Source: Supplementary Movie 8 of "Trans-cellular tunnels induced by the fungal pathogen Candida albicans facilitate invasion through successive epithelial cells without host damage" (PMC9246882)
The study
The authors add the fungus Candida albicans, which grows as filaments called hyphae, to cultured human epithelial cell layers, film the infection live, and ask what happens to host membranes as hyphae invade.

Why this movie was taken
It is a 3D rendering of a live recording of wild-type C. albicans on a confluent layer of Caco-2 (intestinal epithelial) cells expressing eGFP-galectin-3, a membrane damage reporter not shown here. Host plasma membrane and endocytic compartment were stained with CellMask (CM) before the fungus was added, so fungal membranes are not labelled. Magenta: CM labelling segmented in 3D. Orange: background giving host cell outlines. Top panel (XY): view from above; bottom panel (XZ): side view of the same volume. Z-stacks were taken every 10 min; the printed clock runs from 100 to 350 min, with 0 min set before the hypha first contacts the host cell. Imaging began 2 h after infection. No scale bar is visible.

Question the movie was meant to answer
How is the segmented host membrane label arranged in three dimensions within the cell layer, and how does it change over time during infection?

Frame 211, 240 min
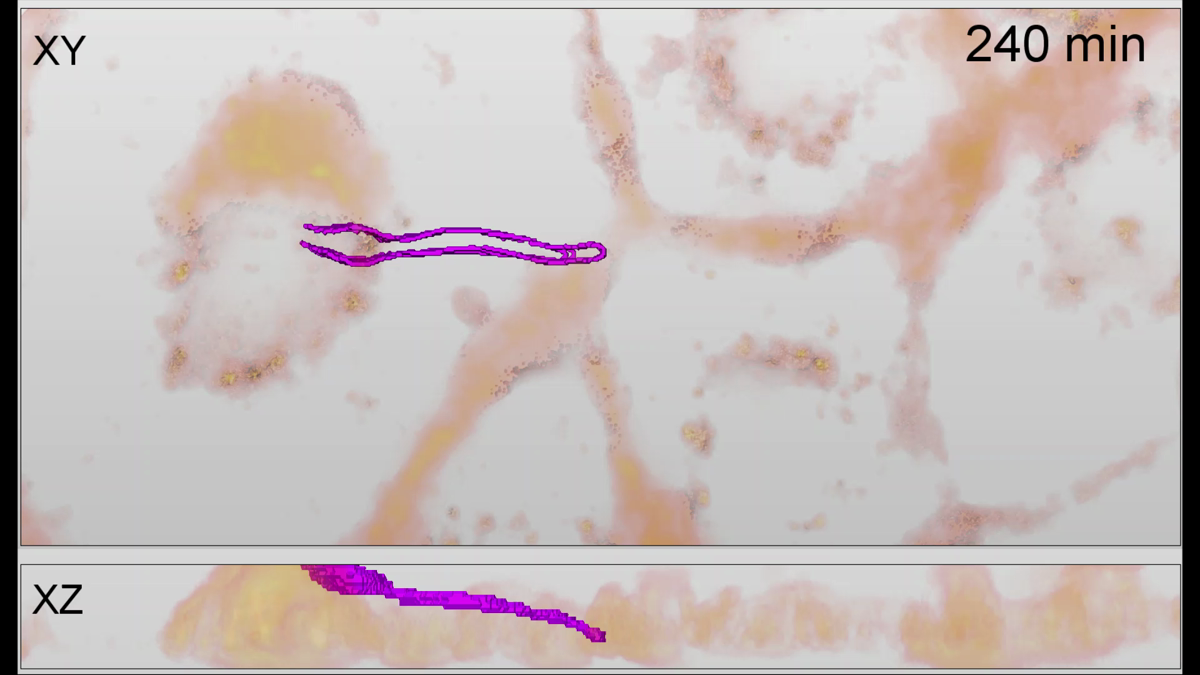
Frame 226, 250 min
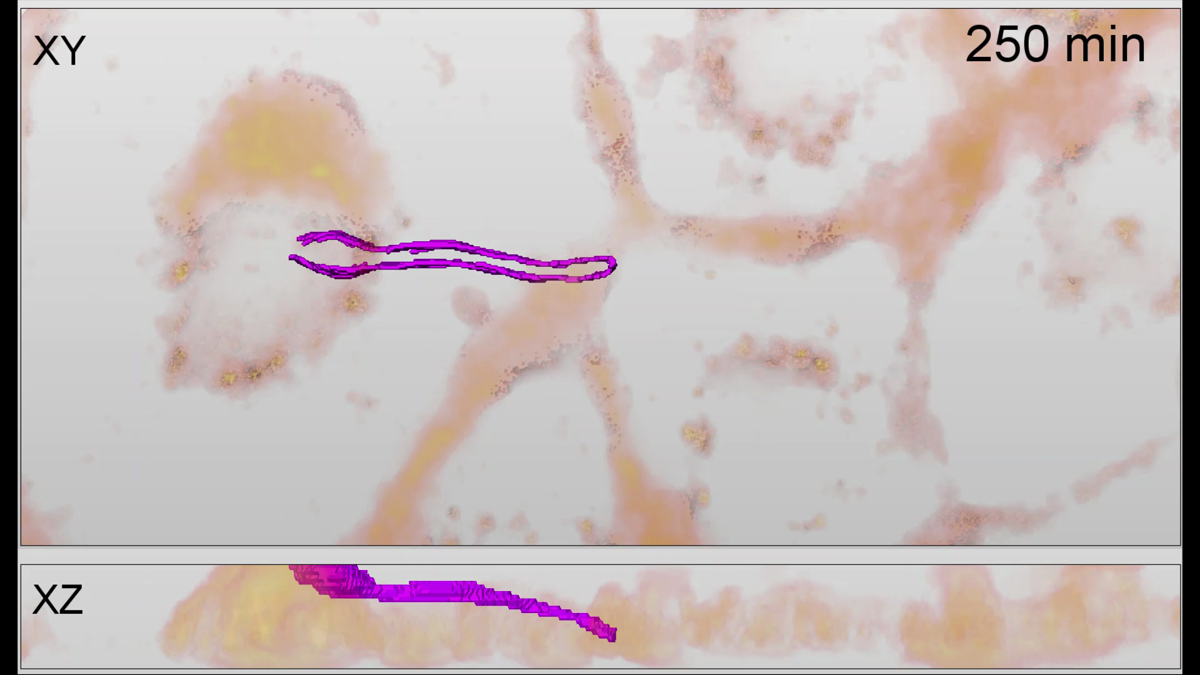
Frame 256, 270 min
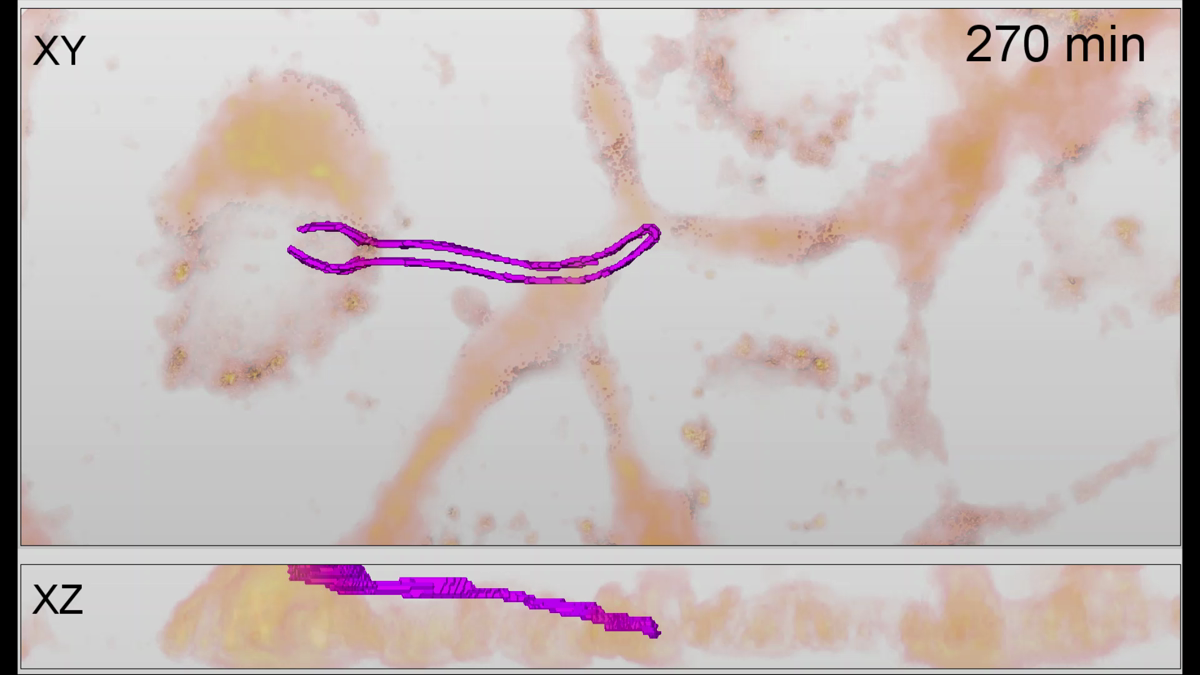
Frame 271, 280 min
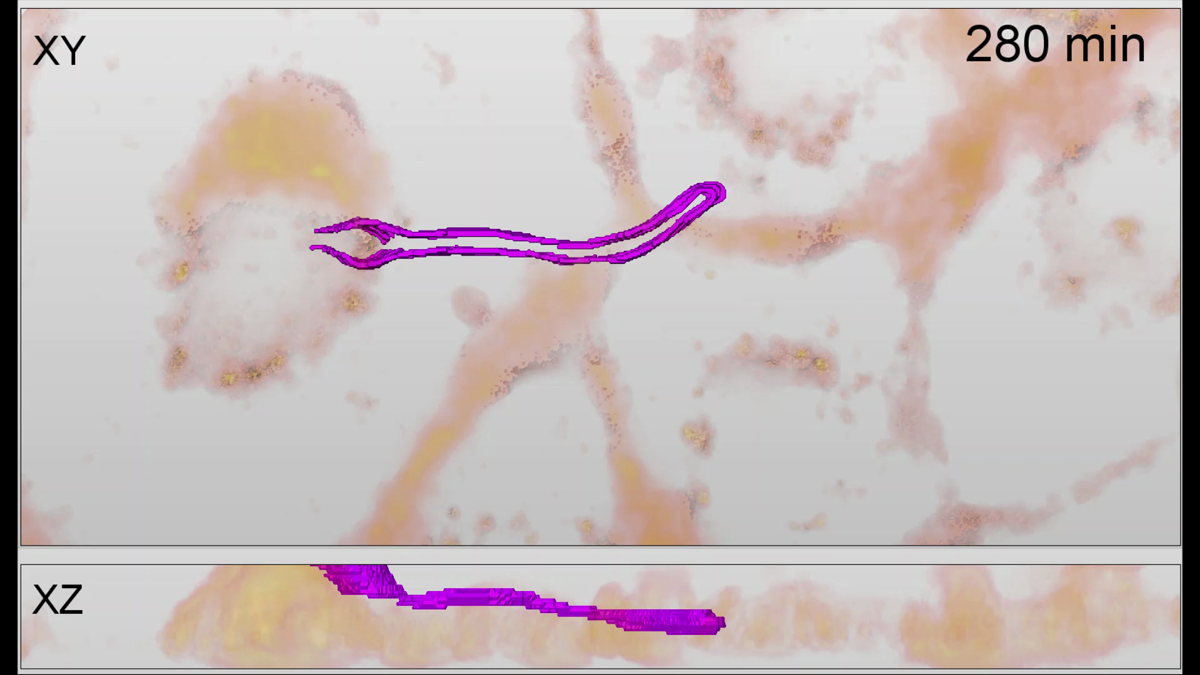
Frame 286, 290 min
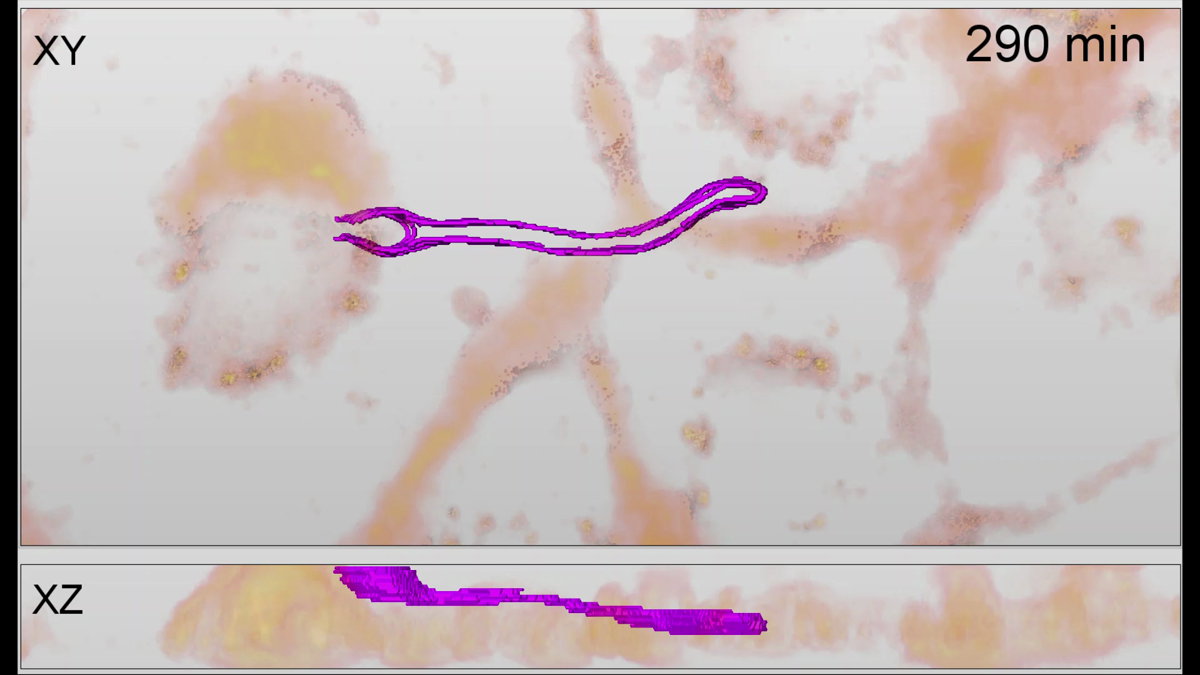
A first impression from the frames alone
Both cell-to-cell crossings lie close to corners where three cell borders meet. In the static outline, three border strands converge at one vertex, and the sleeve tip meets, hooks at and passes that vertex between 240 and 280 min. By 350 min the tip has reached the next place where several strands meet. The notes describe generic borders and do not distinguish bicellular faces from corners. Tricellular contacts are structurally distinct, and the bacterium Shigella is known to use them to spread between epithelial cells. A hypha could be funnelled to such corners or pass them more easily. This is inference: there are only two crossings, the outline is static, the specimen drifts by about a sleeve width, and a projection from above can misplace a border that slopes with depth.

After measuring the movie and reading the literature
One of two hypha crossings hits a corner
A Candida filament growing from one gut cell into the next passed through a spot where three cells meet, but its next crossing and one in another movie were about 5 micrometres from such a corner, so these few cases cannot show that filaments seek corners out.

The tests that would settle whether hyphae prefer corners, many crossings scored in three dimensions and a tricellular marker, cannot be run on these files. What can be checked is whether both crossings are at corners: one of two is.

A Candida albicans hypha tunnels through one Caco-2 cell into a second and then leaves that one. The rendering's orange outline does not change with time, so I measured in Movie 7, the live membrane label from the same infection. The first exit is at a corner: the tip lies 1.0 and then 0.5 µm from the vertex at 240 and 250 min, sits in a sharp border apex while its sleeve bends, and is inside cell 2 by 280 min. At the second exit the hypha passes through the side wall of cell 2 about 4.6 µm from the vertex, two hyphal widths away, with the vertex still visible below it. That edge is 28 µm long, so a random crossing would land that close to an end about a third of the time. The second exit is also not independent: having entered at one end of cell 2's lower border, the hypha ran between border and nucleus and came out near the other end.

Some results lean the other way. Between 190 and 230 min, before contact, the hypha turned by 15-19°, and its heading at 220-230 min pointed within 0.7 µm of the first corner. The finished sleeve wanders between -28 and +19° elsewhere, so a turn of that size is ordinary, but steering is not excluded. Near the second corner its heading passed 3-4 µm to one side.

Other recordings are mixed. In Movie 9 the hypha crosses mid-border, 4.8 and 6.3 µm from the ends. In the electron microscopy volume one crossing runs about 2.3 µm from a three-cell line; the next shows only a two-cell border in the printed sections. Two of five within 2.3 µm has probability 0.19 under a rough random model. That volume also shows cells overlapping obliquely, so a corner seen from above need not be one at the hypha's depth.

Shigella spreads through tricellular tight junctions in about 80% of events, but this tip lay about two-thirds of the way down the layer, away from apical junctions (inference). The source paper displays both crossings in Fig. 3A without remarking on corners, and draws flat two-cell walls in its model. I found no corner analysis for Candida.

Verdict: one corner crossing, one on a side wall, no demonstrated preference; cause untested.

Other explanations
1. Corner preference as in Shigella (tricellulin or receptor route). For: crossing 1 at the vertex, pre-contact turn onto it, SEM 1-to-2 crossing. Against: crossing 2 and Movie 9 are on faces; the tip is deep in the layer, whereas tricellular tight junctions are apical (established knowledge). No marker. About 5%.
2. Mechanical or contact guidance: borders funnel the tip into the angle between them. For: apex at the tip and 25-35° bend at 260-270 min; C. albicans tips reorient on contact (PMC4371639, abstract only). Against: the tip was already within about 1 µm of the vertex on first contact, so the bend follows arrival; no similar slide at crossing 2 or in Movie 9. About 15%, as an explanation of crossing 1 alone.
3. Projection error: CM is a seven-slice maximum projection and borders slope; Fig. 4B shows cells overlapping with oblique three-cell lines. Against: at 250-270 min the bright border hugs the tip. This limits precision to a few µm, could move crossing 1 off or crossing 2 onto a corner at depth, and overlaps with the other readings.

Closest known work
Nearest, opened (passages): PMC3728924, a review citing Fukumatsu 2012. About 80% of Shigella and 40-50% of Listeria spread events occur at tricellular tight junctions; Shigella spread needs tricellulin and clathrin. Same: pathogen passing between epithelial cells at three-cell contacts. Different: actin-propelled bacteria, many events, perturbation. Left as new: only one well-placed corner crossing by a hypha, and one near miss in SEM, with no preference shown.
PMC5989070 (opened, passages): C. albicans translocates mainly transcellularly, with a minor paracellular route; no corner analysis in the passages read.
PMC4775037 (opened, passages): Caco-2 tight junctions limit invasion.
PMC4731814 (abstract only): Group A Streptococcus uses tricellular tight junctions. PMC2869327 (abstract only): Listeria at multicellular junctions. PMC4371639 (abstract only): contact reorientation of hyphal tips.
No C. albicans paper on tricellular crossing came up.

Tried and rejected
Movie 8 outline as a time-matched border map: static. Automatic border intersection in Movie 7: scattered by tens of pixels, replaced by manual readings. Extrapolating Movie 8 headings to the static vertex (misses of 0.8-2.5 µm at 200-230 min): weak, because the specimen drifts; repeated on time-matched CM. There the 200 and 210 min fits are discarded, since the trace jumped to a round vesicle beside the sleeve in both attempts (misses 8.2 and -4.6 µm in a check, 3.5 and -3.1 µm); only 220-230 and 320-330 min are used. My earlier draft said no turn towards the vertex before contact; a check shows one, so that claim is withdrawn. Movie 14: borders not resolvable in rendered frames.

